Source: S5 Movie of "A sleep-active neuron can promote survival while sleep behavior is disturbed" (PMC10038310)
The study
The authors express mutant leak channels in RIS, a single sleep-active neuron, to set its activity lower or higher, and examine behaviour, neuronal activity and survival in first-stage (L1) larvae arrested by starvation.

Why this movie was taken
It is the sample for one strain in a series of six. This larva, RIS::unc-58gf(weak), expresses a sodium leak channel at the lower of two levels in RIS, intended to overactivate it. All neurons express the calcium sensor GCaMP6s (shown in grey; brighter when calcium rises). The larva, starved about 48 h, is in an agarose microchamber (110 x 110 x 10 µm according to the methods). Left: fluorescence image. Right: plots against time (h) of neuronal activity (head neurons as one combined signal, top) and head speed (µm/s, bottom); they are absent in the first frame. Recording 3 h, acquired every 10 s according to the methods; playback 1 min per second. Many file frames are repeats, so the interval between distinct images is unsure. No scale bar.

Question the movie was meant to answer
How do overall neuronal activity and movement vary over time in this larva, and are they related?

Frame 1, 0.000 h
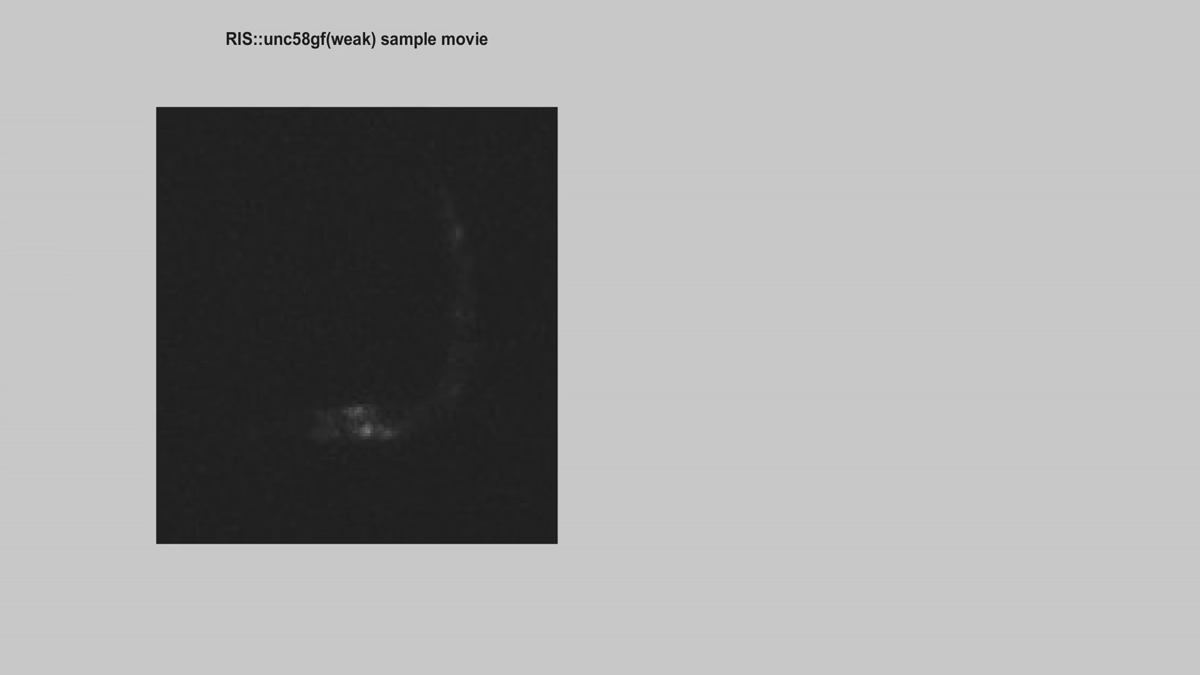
The system is the whole nervous system of a starved, arrested L1 larva, and the experiment asks how one neuron, RIS, sets its overall activity. Most of the larva's neurons crowd into ganglia around the nerve ring in the head. They connect through the ventral cord to motor neurons along the body and to small tail ganglia. From other work, RIS is a GABAergic and peptidergic head interneuron that depolarises at sleep onset and releases inhibitory FLP-11 neuropeptides, quieting other neurons and stopping movement. Starved larvae normally alternate between waking and such sleep bouts. Here a sodium leak through UNC-58gf should hold RIS more depolarised, which could deepen or prolong quiescence, or could disturb RIS's ability to switch on and off.

GCaMP6s is brightest in the head ganglia, where a few cell bodies or clusters stand out, while the cord is faint along the curved body and a small spot near the far end is probably a tail ganglion. This brightness reflects neuron density and sensor level as well as calcium, and RIS cannot be singled out among the labelled cells. The larva lies in an open bend, but a single posture, without traces yet, cannot tell sleep from waking.

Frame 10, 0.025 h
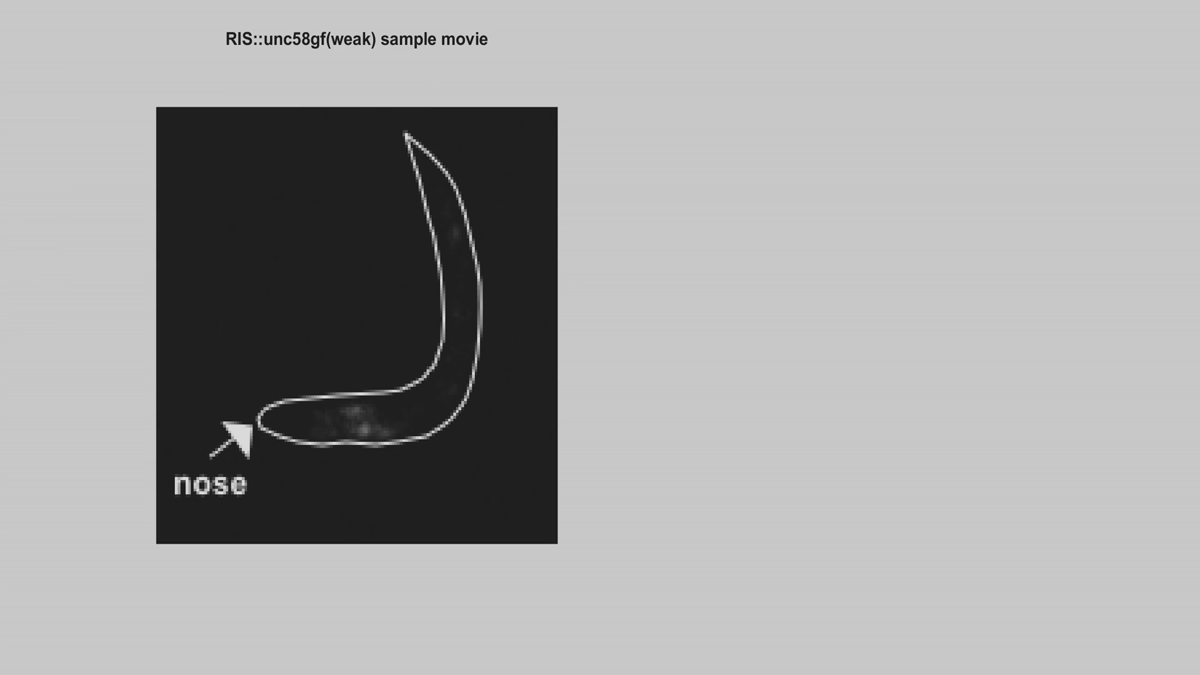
The nervous system shows no resolvable change here. The larva keeps exactly the same bend, and the same head clusters hold their positions and relative brightness. Their apparent dimming coincides with the added outline and is probably a display rescaling, so it should not be read as falling calcium. This may also be a single image held for labelling, so the stillness is not evidence that RIS has put the larva to sleep.

The outline does place the anatomy. The brightest GCaMP6s cells sit about a fifth of the body length behind the nose, where the ganglia surround the nerve ring. The dimmer region ahead of them probably holds the anterior pharynx and the thin sensory dendrites running to the nose. The faint posterior spot lies well short of the tail tip, which fits the ganglia near the anus, with mostly neuron-poor tail beyond.

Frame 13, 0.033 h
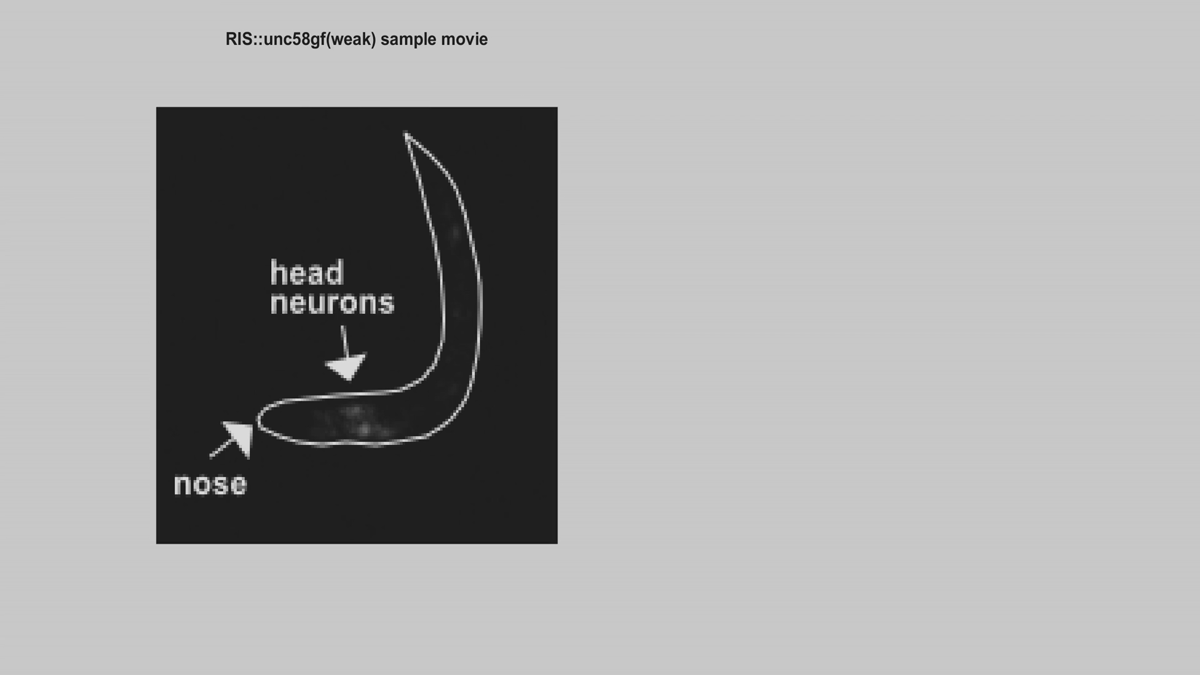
The nervous system again shows no change: the larva holds the identical bend, and each GCaMP6s cluster keeps its place and brightness. Because the image still seems to be held for labelling, this says nothing about whether the larva is asleep or awake.

The new label confirms that the bright clusters behind the nose are the head neurons, whose calcium will be pooled into one activity trace. Those ganglia contain sensory neurons, interneurons and head motor neurons, so the pooled signal should report the general state of the brain rather than any one circuit. RIS probably contributes little to it. In other work RIS calcium rises at sleep onset while most other neurons fall quiet, so if the leak makes RIS more inhibitory, the pooled signal should drop even as RIS itself depolarises. The trace will therefore report the effect on RIS's targets, not RIS activity directly.

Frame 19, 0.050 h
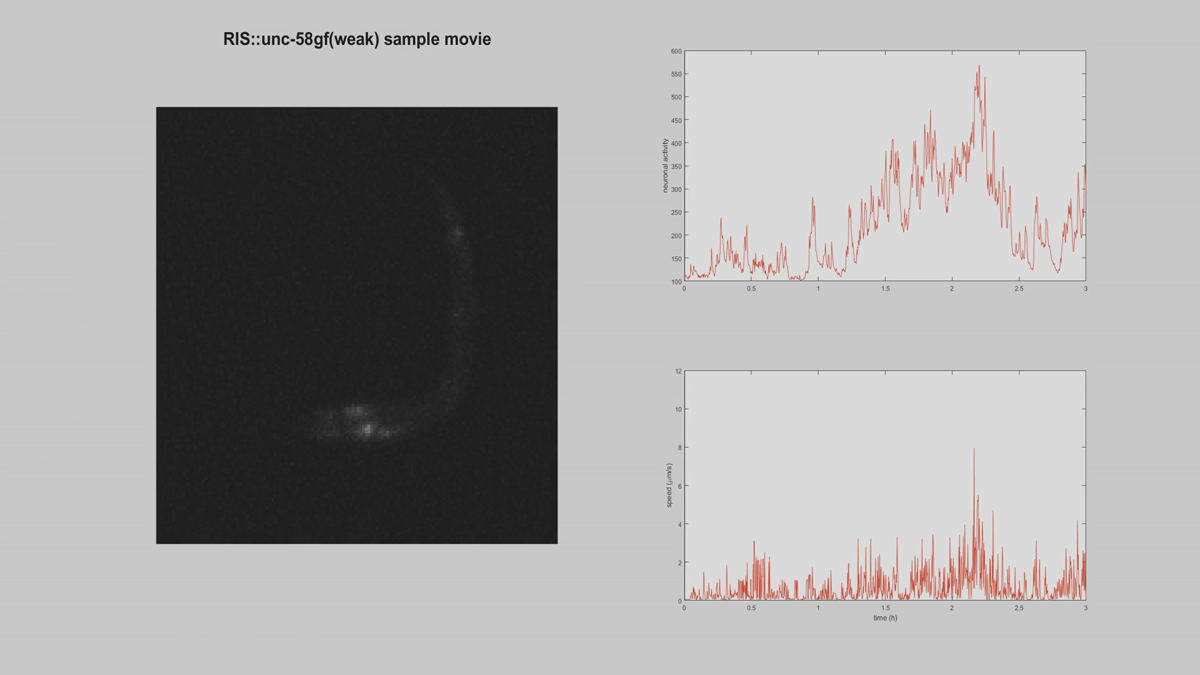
The larva's brain moves between quiet and active states over minutes to an hour, and movement broadly follows. The traces for the whole recording now appear: head-neuron GCaMP6s sits near its floor with little head movement at about 0.8 to 0.9 h, probably a sleep bout. From about 1.2 h it climbs in surges to a peak near 2.2 h, where head speed also peaks at about 8 µm/s, then both fall.

The two traces do not match at every moment: the plotted speed rises to about 3 µm/s near 0.5 to 0.6 h with only modest calcium. Whether the body really moves then has to be judged from the images, because a head tracked through its own neurons can appear to jump when different dim cells dominate. A slow arousal signal, perhaps neuromodulatory, could set the hour-long rise, with motor bursts on top. The weak leak therefore does not lock this larva into silence, but without a control the traces cannot show whether it changes sleep.

At this moment the larva keeps its bend and cluster pattern, consistent with the low calcium and speed at the start of the traces.

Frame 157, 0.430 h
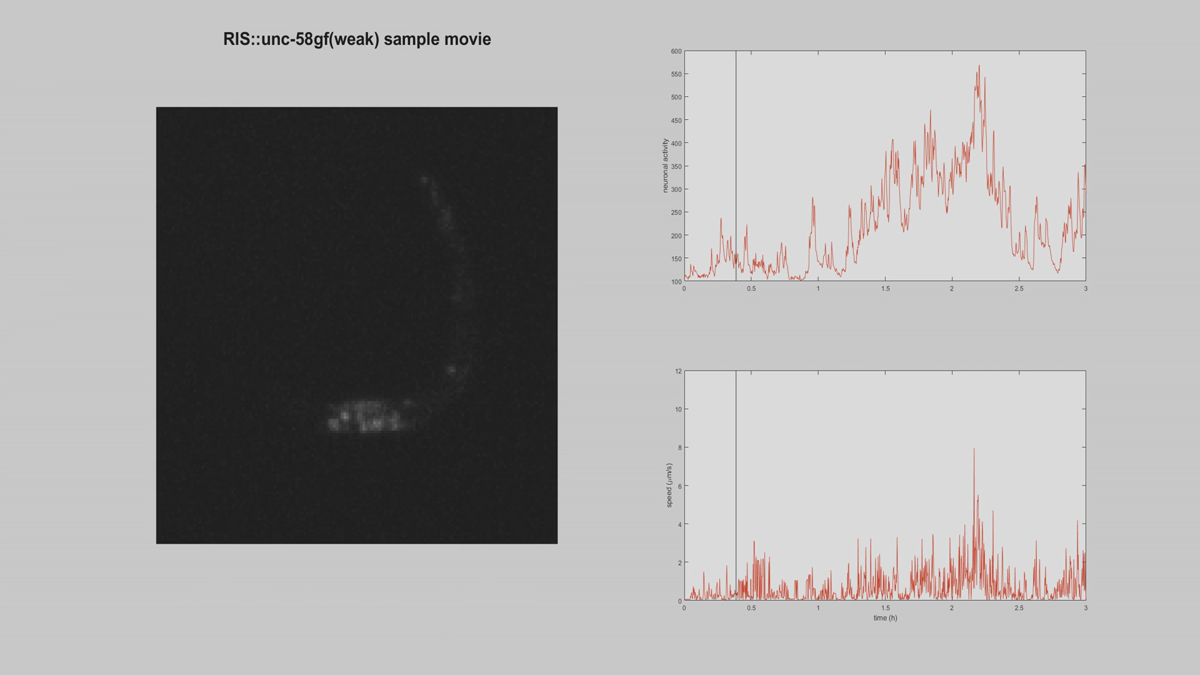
The larva leaves its initial quiet state for a weak, brief arousal. While the time cursor is below about 0.2 h, it holds almost the same bend and head calcium stays near its floor with only small head movements, so this stillness, unlike that of the held opening images, probably reflects real quiescence. The trace then climbs to about 235 near 0.27 h, and GCaMP6s comes up across many head neurons instead of two dominant clusters.

Over the same period the larva slides tail-first along its own curve, then moves forward again by the current cursor time, about 0.39 h. In other work, backward and forward command interneurons such as AVA and AVB drive these switches, but they cannot be identified here.

Calcium is already back to about 150. Head speed stays mostly below 2 µm/s, so the brain can activate with little travel. The newly bright cell behind the head may be a cord motor neuron, though body rolling could also have exposed it and altered the head pattern.

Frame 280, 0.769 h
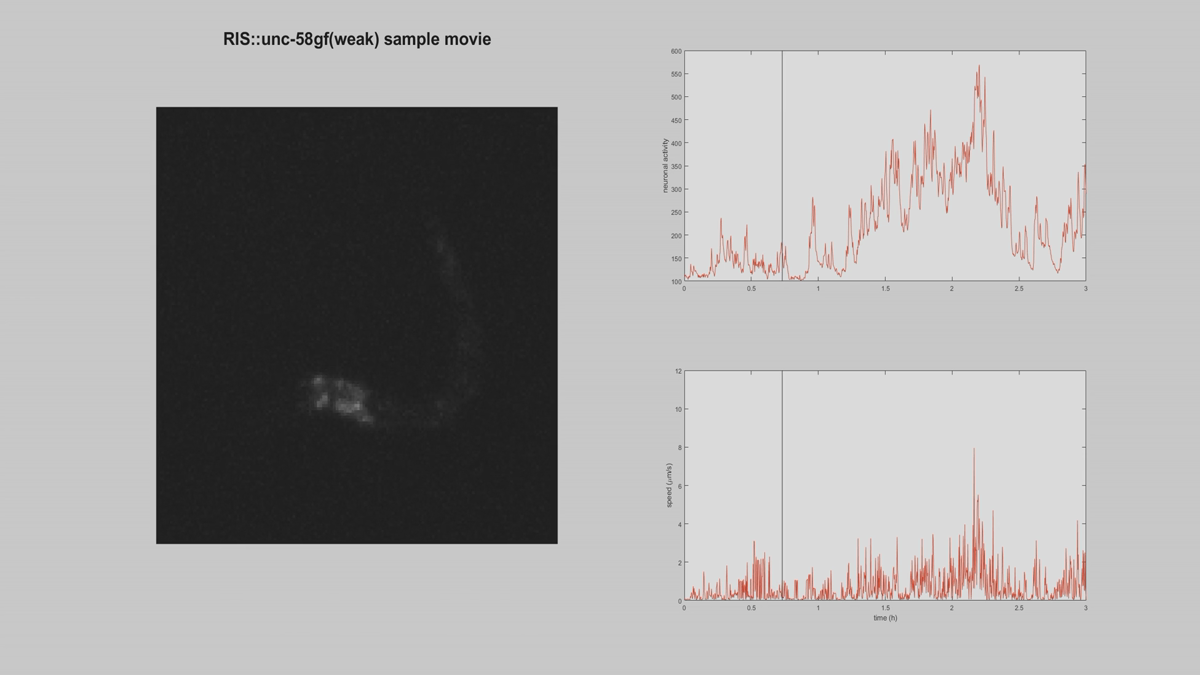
The larva is mostly quiescent over this stretch, with its brain slightly above the floor and two short arousals breaking the stillness. The first comes at about 0.46 h: head calcium reaches about 220 while the head swings and reaches forward, then settles back within a minute or two. The second comes at about 0.7 h, with calcium near 185: the tail follows the body curve forward and the head swings to a new angle. In both, movement and brain-wide calcium rise together.

Between them, from about 0.48 to 0.65 h, the body holds almost the same bend for minutes at a time, with only a few small head shifts. The plotted speed nevertheless rises to about 3 µm/s, which would carry the head through many times the displacement seen, so this is probably not a motor burst. A few front head cells brighten during this time, and the tracked head position may have switched between them and the rear cluster. Head calcium, mostly 110 to 160, fits a quiet larva better than a vigorous one. It is not fully at its floor, so this may be light sleep or quiet waking. The cell behind the head fades, consistent with either transient activity or rotation.

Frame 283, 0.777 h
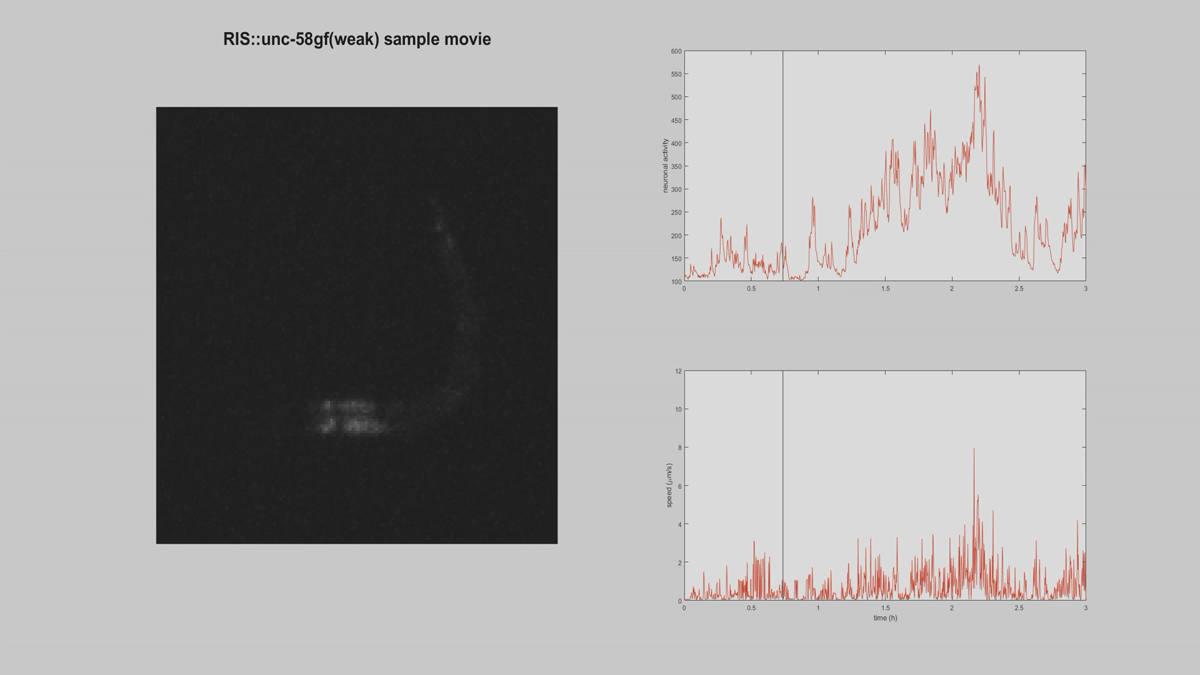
The larva makes a short reversal and straightens its head during a small arousal. Over roughly half a minute the tail neurons shift tail-first along the body curve, undoing part of the recent advance. The head ganglia move back only slightly but swing sideways, turning a tilted, curved cluster into two straight, parallel rows. Head and neck muscles probably relaxed or contracted on the opposite side, while a brief backward command drove the body.

The straighter head shows its architecture better: neurons lie on both sides of a dark midline, probably the pharynx, and the gap between front and rear groups may mark the nerve ring.

GCaMP6s looks slightly dimmer across the head. Rotation or focus could cause that, but the trace has also just passed its small peak of about 185, so calcium may be starting to fall. RIS's role cannot be seen here.

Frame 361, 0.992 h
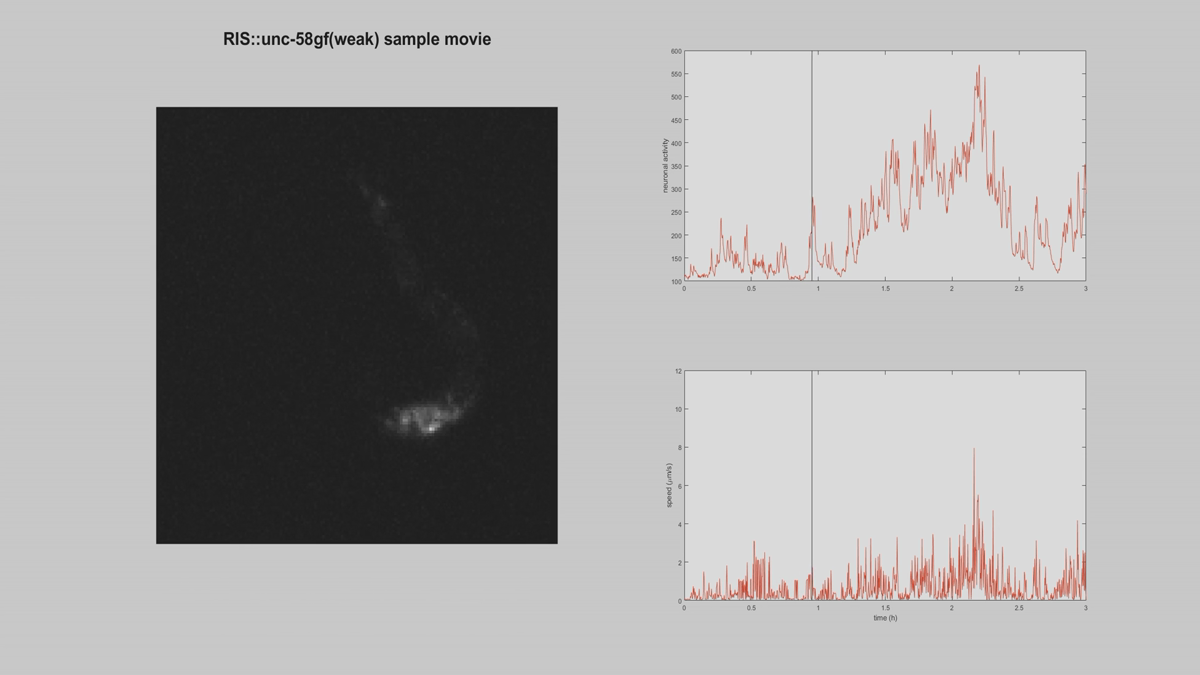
The larva's brain drops into a quiet state of several minutes, then wakes abruptly. Head GCaMP6s dims while the two rows of head neurons hold their place, and after a small tail shift the body stays almost still. The trace lies at its floor of about 100 from roughly 0.77 to 0.9 h, so calcium and movement fall together, supporting the expected sleep bout. RIS probably inhibits the other neurons here, but its activity remains unseen, and arousability was not tested.

By the 0.95 h cursor position, many head neurons brighten together as the trace surges toward about 285. The head draws back toward the body bend and the tail neurons shift tail-first, showing a clear reversal, probably driven by backward command interneurons such as AVA. Rolling or bending may explain the compacted rows, but hardly the whole brightening. The weak leak therefore still permits rapid brain-wide arousal, although head speed stays below about 2 µm/s.

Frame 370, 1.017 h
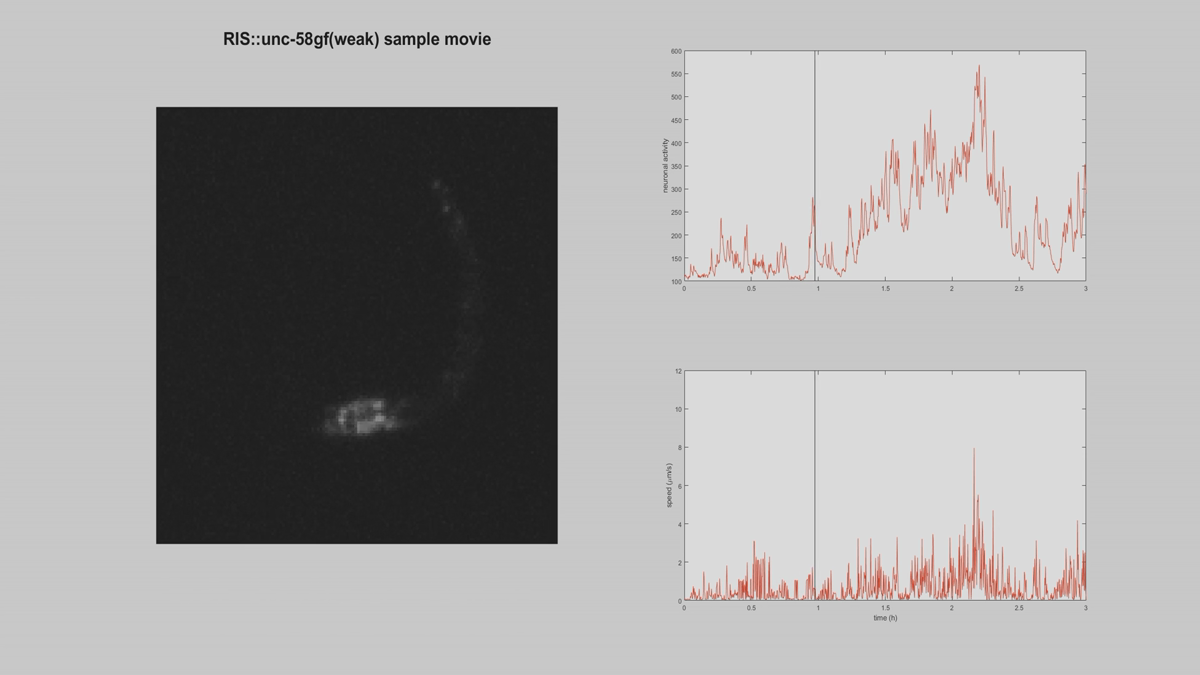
The larva's arousal peaks and starts to subside within about a minute and a half, and its motor program turns from backing up to pushing the head forward. GCaMP6s first brightens in a few separate head cells while the head swings to one side. The head then swings back and extends away from the body bend, and by the end the head cells are evenly dimmer. The cursor (about 0.97 h) sits near the 285 peak, just before the trace drops steeply to about 150, so the dimming is probably a real calcium fall, although the ring-like head pattern suggests some rolling.

The posterior body unbends and swings sideways instead of following the head's path, so this is more a change of posture than efficient crawling, which fits head speeds of only 1 to 2 µm/s. Forward circuits, including AVB, have probably taken over from AVA. Renewed RIS inhibition could help end the surge, but so could the neurons' own recovery, and RIS cannot be seen here.

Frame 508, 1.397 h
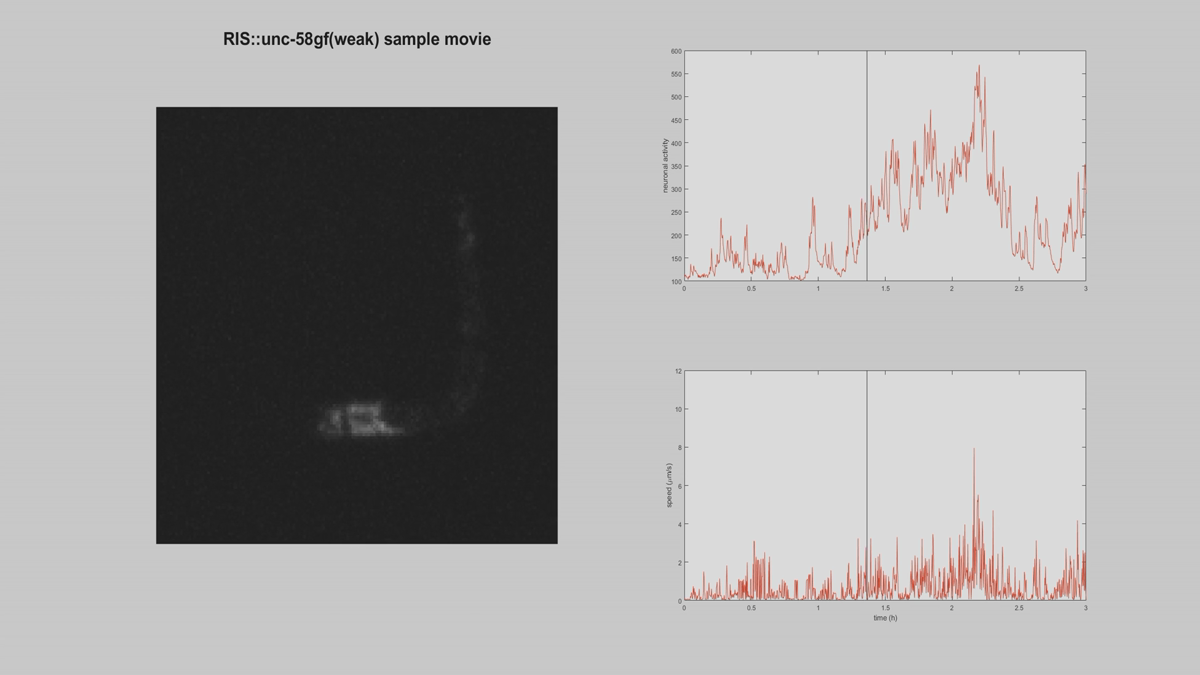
The larva's brain falls quiet twice more in short bouts, then enters the long climb toward its most active period. After the last surge the body holds still for about three minutes with head GCaMP6s near 140. Two small arousals follow, to about 185 near 1.05 and 1.10 h, with head swings and, in the second, a short retreat in which the tail swings toward the head. The larva then relaxes into an open L and stays still for nearly four minutes, while the head neurons reach their dimmest, about 110 to 115 near 1.16 h. These look like brief sleep bouts, though arousability was not tested.

Within about four minutes a surge to roughly 265 follows, strongest in a few head cells, and head and tail advance along the curve before dropping back. A second surge, to about 280, begins with the opposite movement: near 1.30 h the whole body slides far backward around the bend, with speed above 3 µm/s, and then returns forward into the L. The 0.95 h surge also came with a reversal. Brain-wide activation therefore does not fix direction.

Calcium now falls less between surges, which suggests a slow arousing drive or weaker RIS inhibition, neither visible here. The chamber walls may guide the repeated return to the L.

